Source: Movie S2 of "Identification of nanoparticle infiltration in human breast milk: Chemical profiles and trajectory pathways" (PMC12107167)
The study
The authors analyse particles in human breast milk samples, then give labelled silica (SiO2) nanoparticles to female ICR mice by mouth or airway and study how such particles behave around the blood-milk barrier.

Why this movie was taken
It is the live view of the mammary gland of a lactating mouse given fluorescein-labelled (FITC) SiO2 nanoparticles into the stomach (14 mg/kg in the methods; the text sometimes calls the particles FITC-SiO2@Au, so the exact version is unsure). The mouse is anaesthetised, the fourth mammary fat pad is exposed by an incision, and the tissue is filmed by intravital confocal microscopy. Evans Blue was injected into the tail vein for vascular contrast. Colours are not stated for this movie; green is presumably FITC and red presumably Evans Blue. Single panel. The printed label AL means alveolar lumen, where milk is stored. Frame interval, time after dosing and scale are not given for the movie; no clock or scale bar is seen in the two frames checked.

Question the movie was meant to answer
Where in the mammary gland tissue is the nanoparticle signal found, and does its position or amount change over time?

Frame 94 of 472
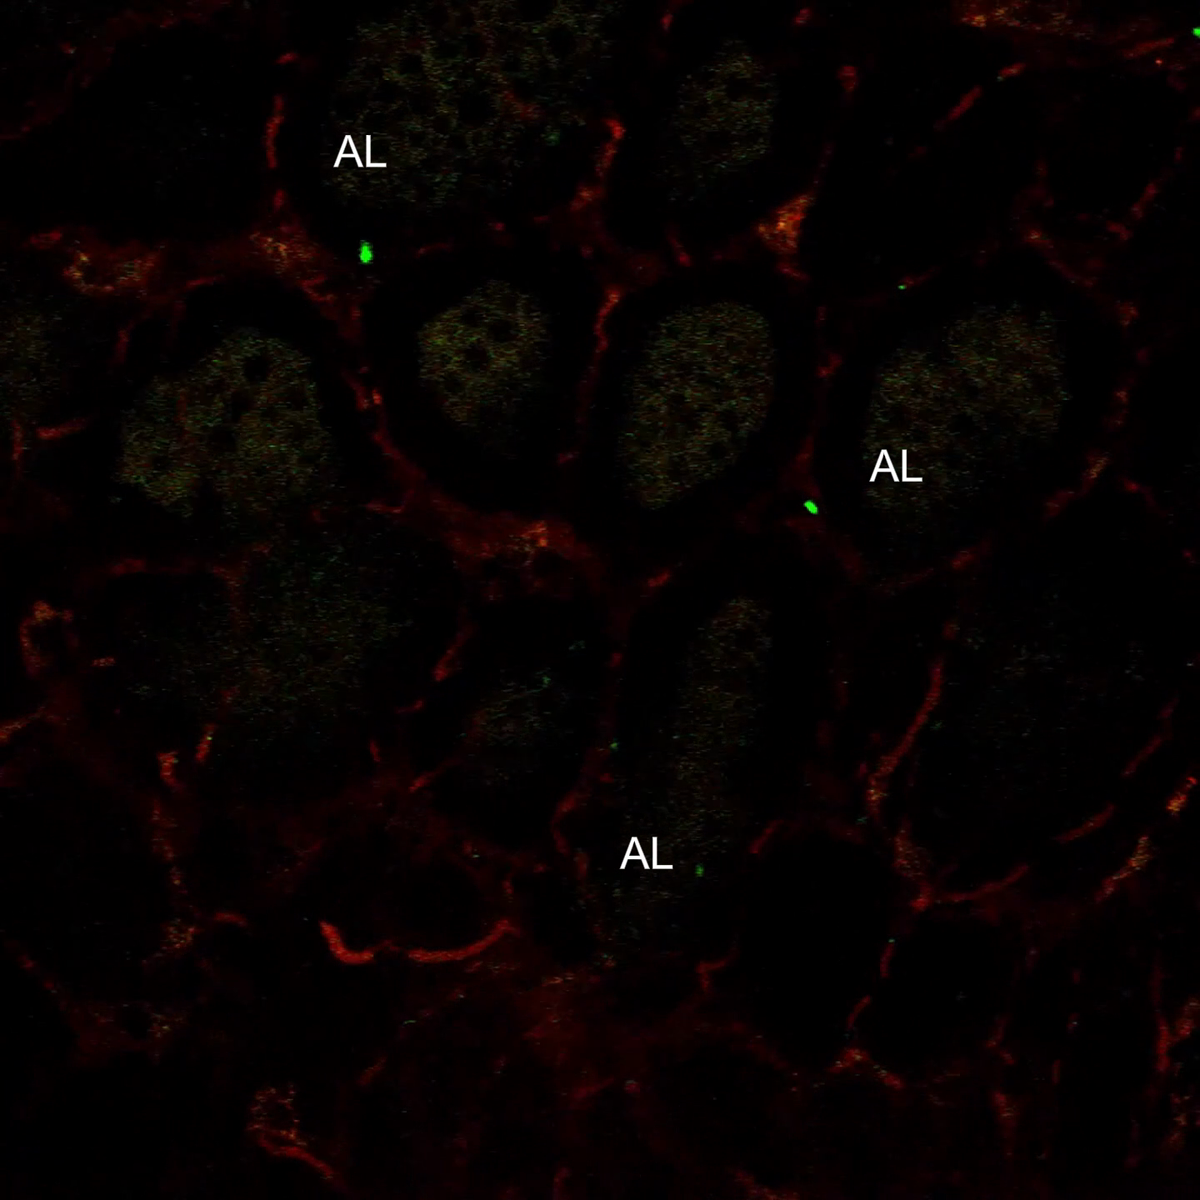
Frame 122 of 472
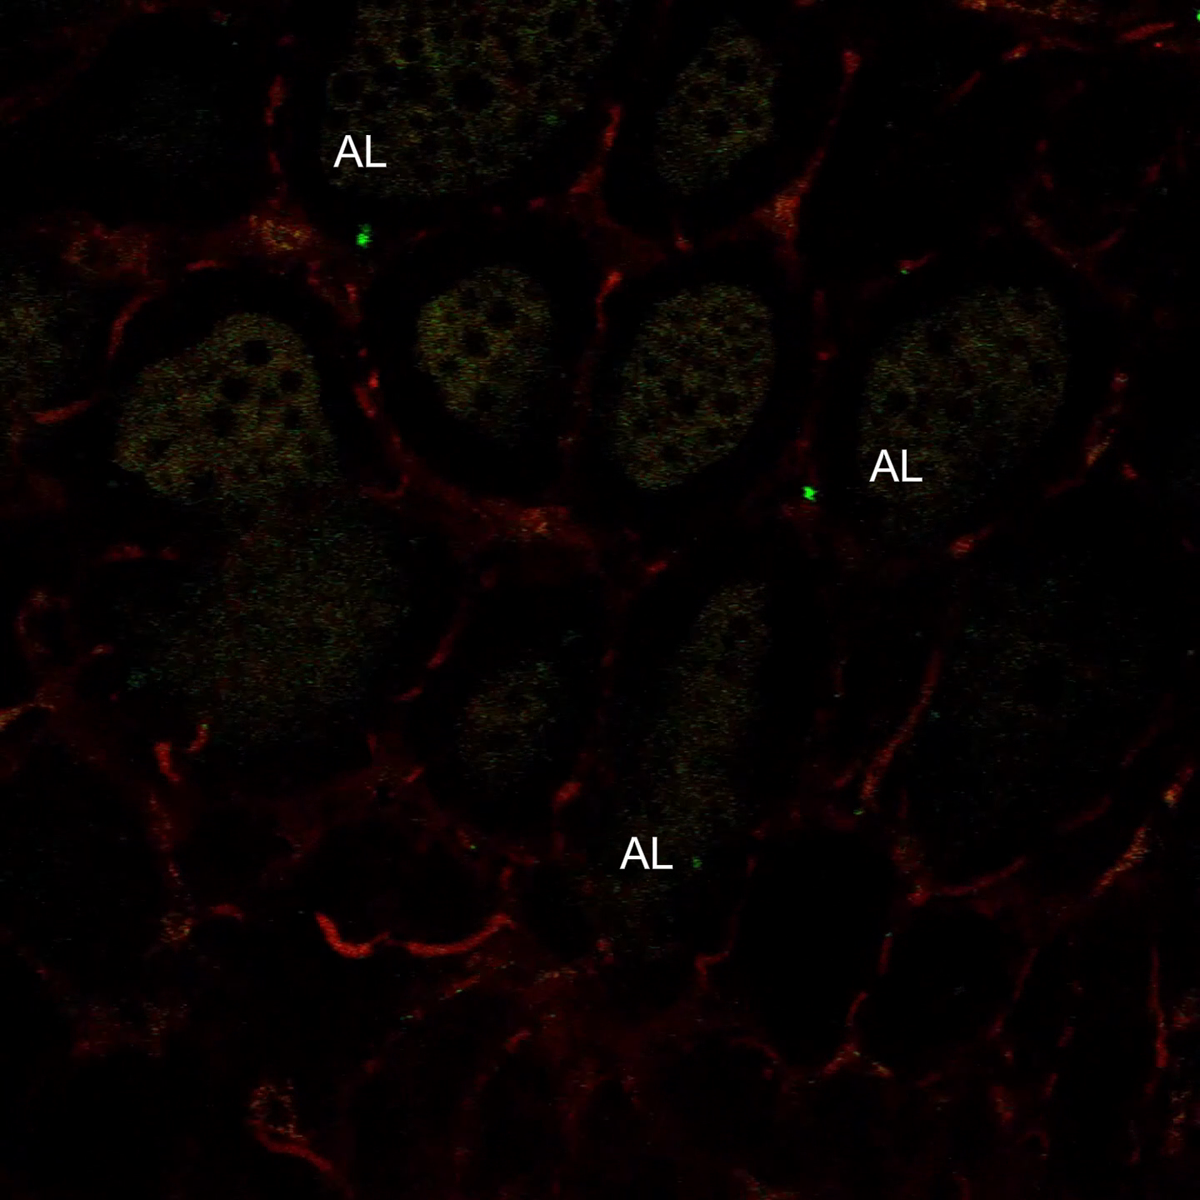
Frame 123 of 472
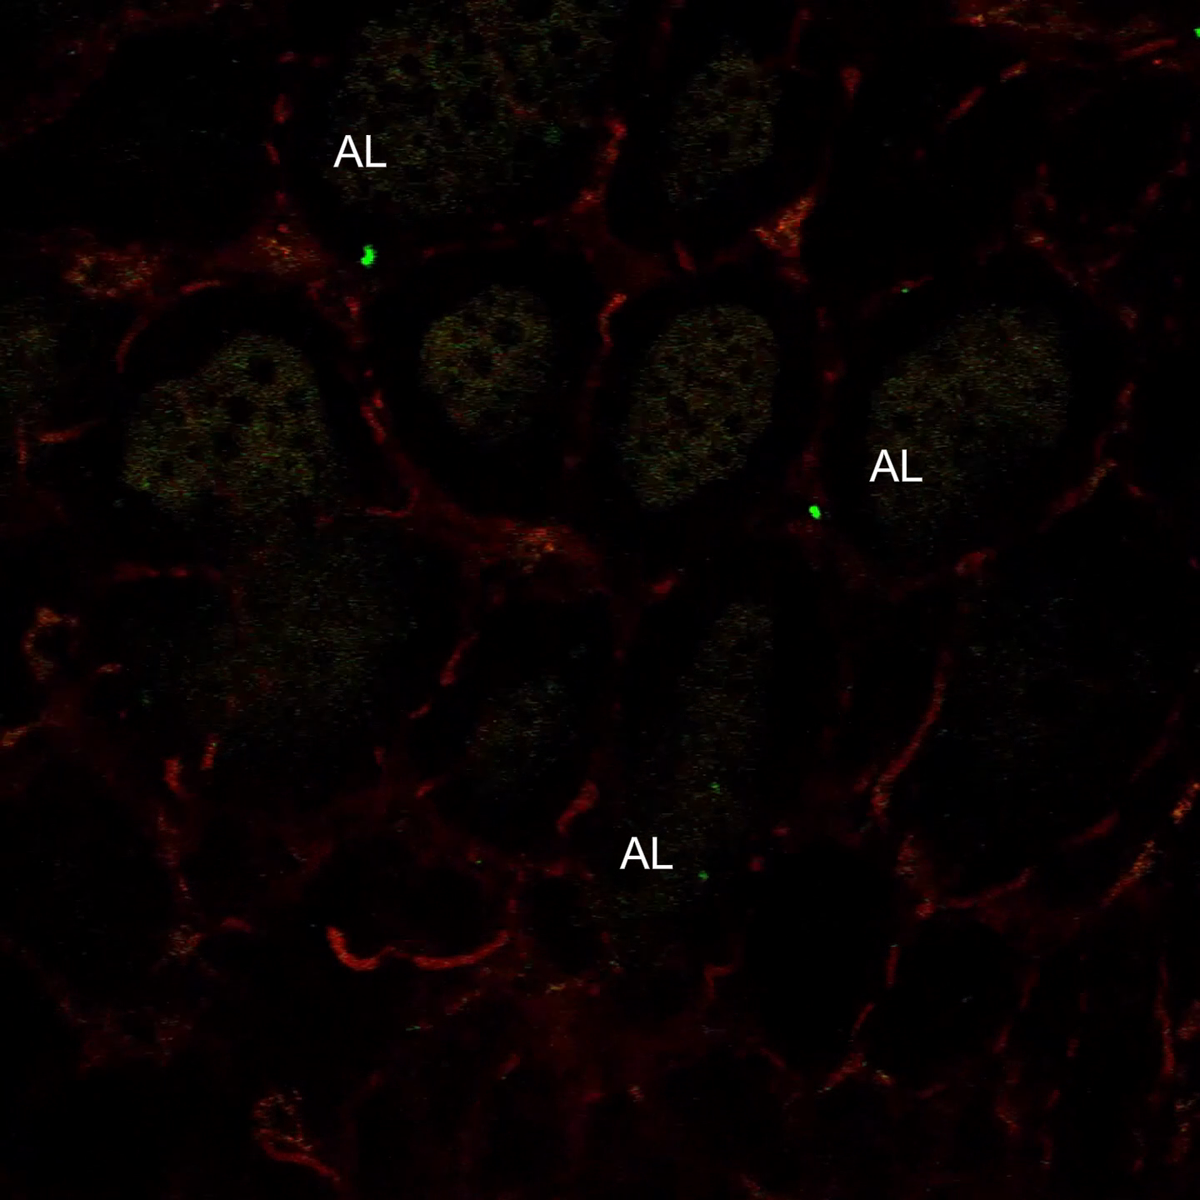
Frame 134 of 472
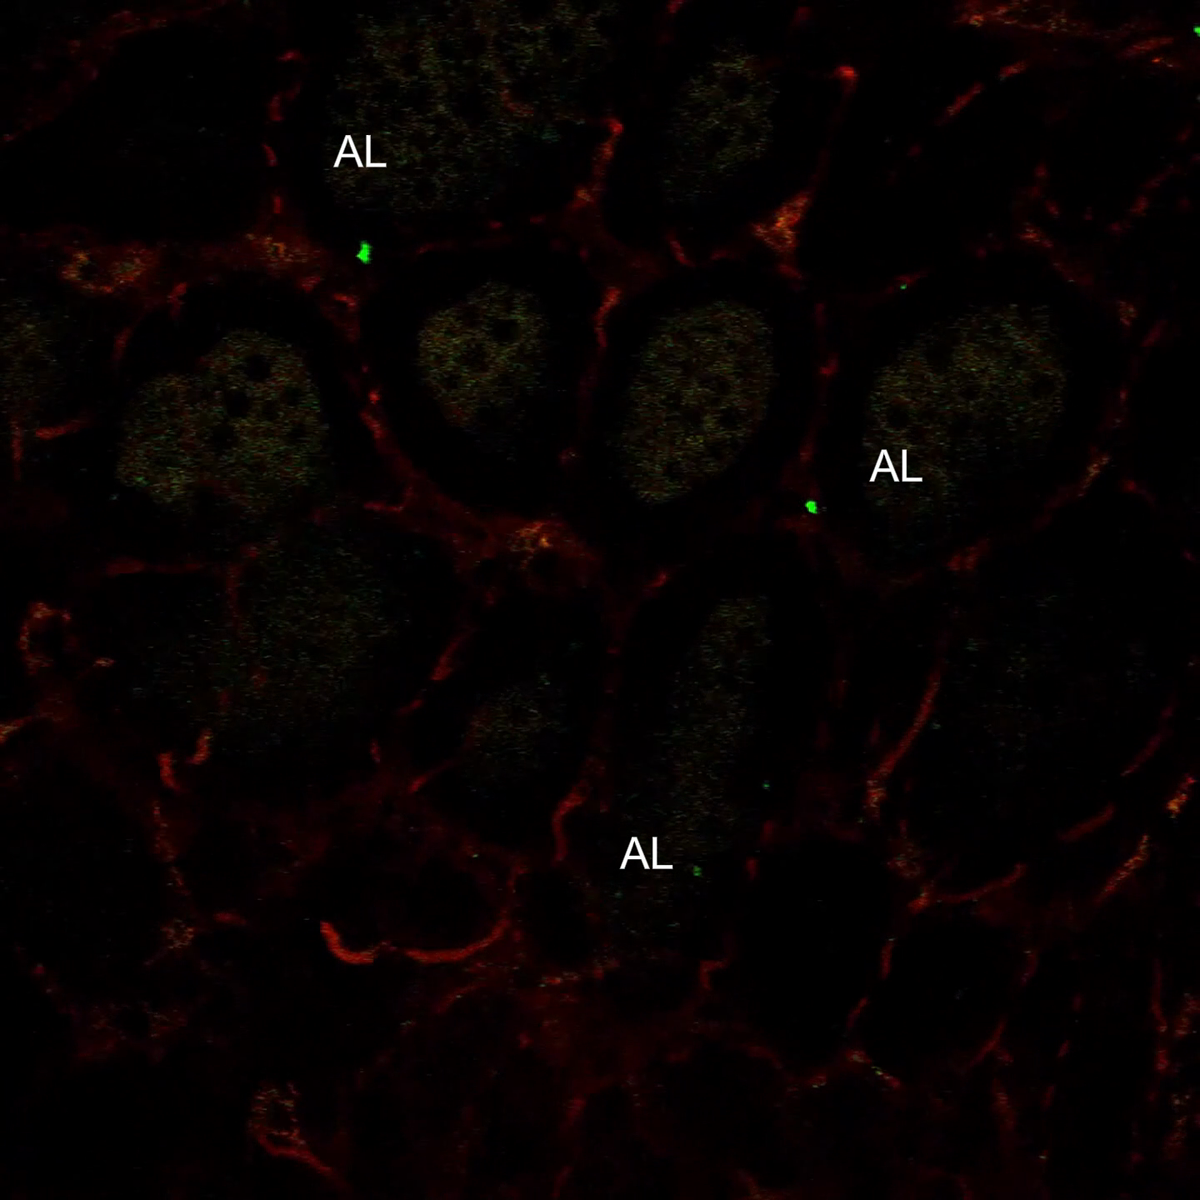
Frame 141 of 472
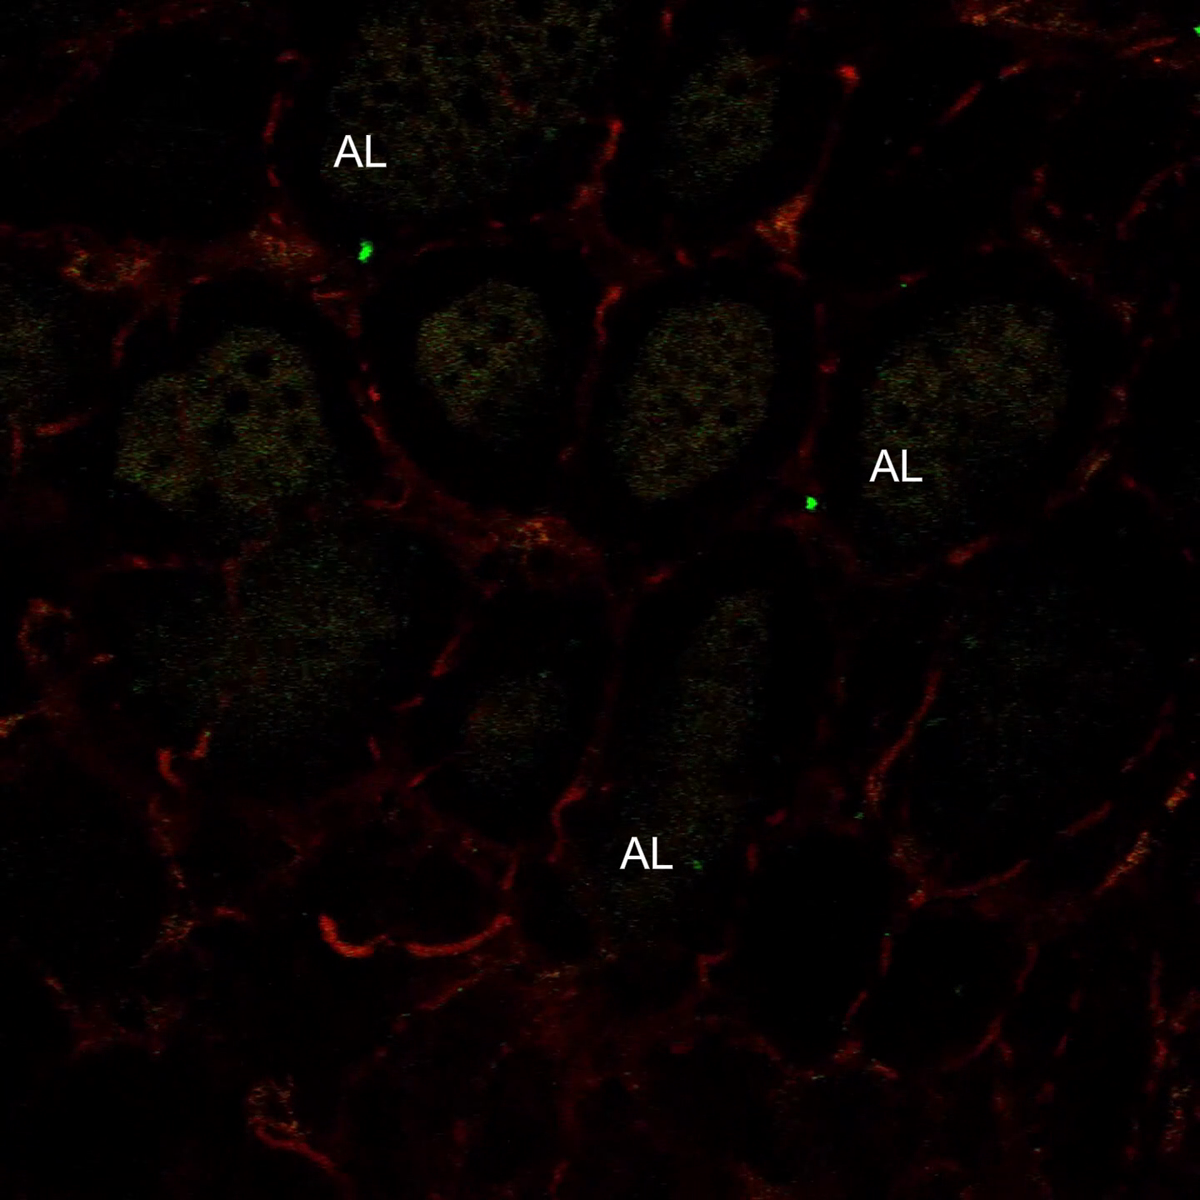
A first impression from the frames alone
The gland's own motion works as a clock and may rule out crawling cells as carriers. Seen: the kymograph shows regular swings, each about 11-12 frames after frame 217. The late cluster covers a little over one lumen width in about 15 frames, so between one and two swings. Established knowledge: an anaesthetised mouse usually breathes about once or more per second, and leukocytes crawl micrometres per minute. Inference: if one swing is one breath, the body crossed a lumen-sized distance in a few seconds at most. That is far too fast for crawling, and fits slow blood or lymph flow or rolling. Crawling survives only if the frames are far apart and the swing is a sampling artefact. This challenges the earlier notes, which leaned toward cell carriage.

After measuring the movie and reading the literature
Labelled bodies move too fast for crawling cells
Timed against the regular swing of the mouse's mammary gland, which is probably its breathing, three of three moving nanoparticle-labelled bodies travelled too fast to be crawling cells, but whether cells or free clumps carried the label, and in which channel, cannot be seen.

Could the moving labelled bodies in this lactating gland be crawling cells? First, what cannot be tested: there is no breathing trace, frame interval or scale, so reading the swing as a breath is inference, as is every speed in micrometres.

The swing itself is real. The 472 frames hold about 270 different images, slowed before a cut at frame 217. In different images the cycle is 10.2 before and 10.1 after. The reader's escape route for crawling was a sampling artefact. Because rows are scanned in order, lower rows should run ahead, and they do, by 0.79 image over the full height, with no trend across columns; simulated simple aliasing gives 7-8.5. Sideways motion gives 0.82. A short scan with long waits would imitate this, so regularity was simulated too: with 1% variation in breath length, continuous filming passes always, one breath per image 35%, two 2%, five or more never. The lag drifts from 1.00 to 0.63 over the clip, unexplained. Movie S1 agrees in sign in its usable strips.

Three moving bodies were found, and 3 of 3 exceed the largest apparent shift of stationary spots, 12.2 px: 135 px in 13 images, 64 px in 4, 53 px in 3. Only the first is followed across a lumen-sized distance, in 1.3 swings. It then rests about 16 swings and leaves, a small green piece staying behind. On an assumed 350-700 um field this is 39-78 um per swing. Neutrophils roll at 55-64 um/s and crawl at about 10 um/min (established knowledge). Crawling would need swings lasting minutes; even one or two breaths per image would leave several um/s.

Two limits matter. The channel is uncertain: only the early body's first leg lies on an Evans Blue vessel (95th-97th percentile of red), while the late route is at the 30th. An unstained capillary or lymph both remain. And crawling is excluded only during these moves: a leukocyte carried or rolling in flow would look the same as a free clump. About seven spots stay put, and nothing is shown about them or about passage into milk.

The source passages and Figs. 3-5 and S3 give no tracks, speeds or gating, and the proposed cell carriage is not contradicted. The nearest opened paper shows mammary leukocytes carrying iron particles to milk; scan distortion by motion is known. What remains new is small: a timing check that removes crawling for three filmed moves. Frame interval and pixel size from the authors would settle it.

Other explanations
1) Crawling leukocyte during the moves (about 0.03). For: cell-sized look (about 13 px, saturated), rest of 16 swings. Against: 3 of 3 speeds; needs minutes per swing.

2) Slow time lapse with an aliased swing (about 0.04 in total). One breath per image with very steady breathing survives (35% pass at 1% variation, 0% at 3%); two passes 2%; five or more 0%. None that survives slows the bodies to crawling.

3) Swing is heartbeat or slow gland contraction (about 0.1). Heartbeat makes speeds higher; a 10 s contraction still gives about 5 um/s.

4) Lag is a real wave in the tissue and not scanning (about 0.1). For: column control cannot exclude a top-to-bottom wave; lag drifts over time. Against: same value in vertical and sideways motion (0.79, 0.82), same sign in Movie S1. If true, the long-wait case rests on the regularity test alone.

5) Channel: blood capillary unstained or out of plane (about 0.5), lymph or other fluid path (about 0.35), undecided rest. For blood: early first leg on red vessel, Movie S1. Against: late route at 30th percentile of red.

6) Carrier: leukocyte or free aggregate, about even; no cell marker.

7) Tissue or focus shift (under 0.02): control maximum 12.2 px.

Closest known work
Nearest: PMC9475556 (passages opened): mammary macrophages and neutrophils take up iron oxide particles and carry them into milk; sinomenine lowers it. Same organ and carrier idea; the passages read show no live tracking or speeds. Left as new: only that 3 filmed bodies move too fast for crawling, and the timing check.

PMC12107167 (source, passages opened): same bodies, not timed.
PMC3603207 (passages opened): neutrophil rolling 55-64 um/s; crawling scored in um/min; no particles.
PMC7187339 (passages opened): motion artefacts inside raster-scanned frames, treated as an error.
PMC6201912 (passages opened): strip registration of raster-scanned retinal images, for correction.
PMC10911610 and PMC8493718 (passages opened): mouse breathing under anaesthesia.
PMC8217050 (opened, no match for breath or motion).
PMC11615809 (abstract opening only): quantum dots in live lung microcirculation.

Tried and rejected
File frames as time: rejected. Metadata: only PNG frames present. Slower breathing before frame 217: rejected, same 10.2 images per cycle. Strip test alone as proof against all aliasing: not sufficient, a short scan with a long wait fits it; regularity simulation added. Claim that the bodies travel in capillaries: narrowed, late route shows no red above chance. Early body reaching the lumen by frame 123: not accepted, track lost. One 20-image block of the rest position read 11 px low because detections of the faint body were mixed in. Exact speed: not given.

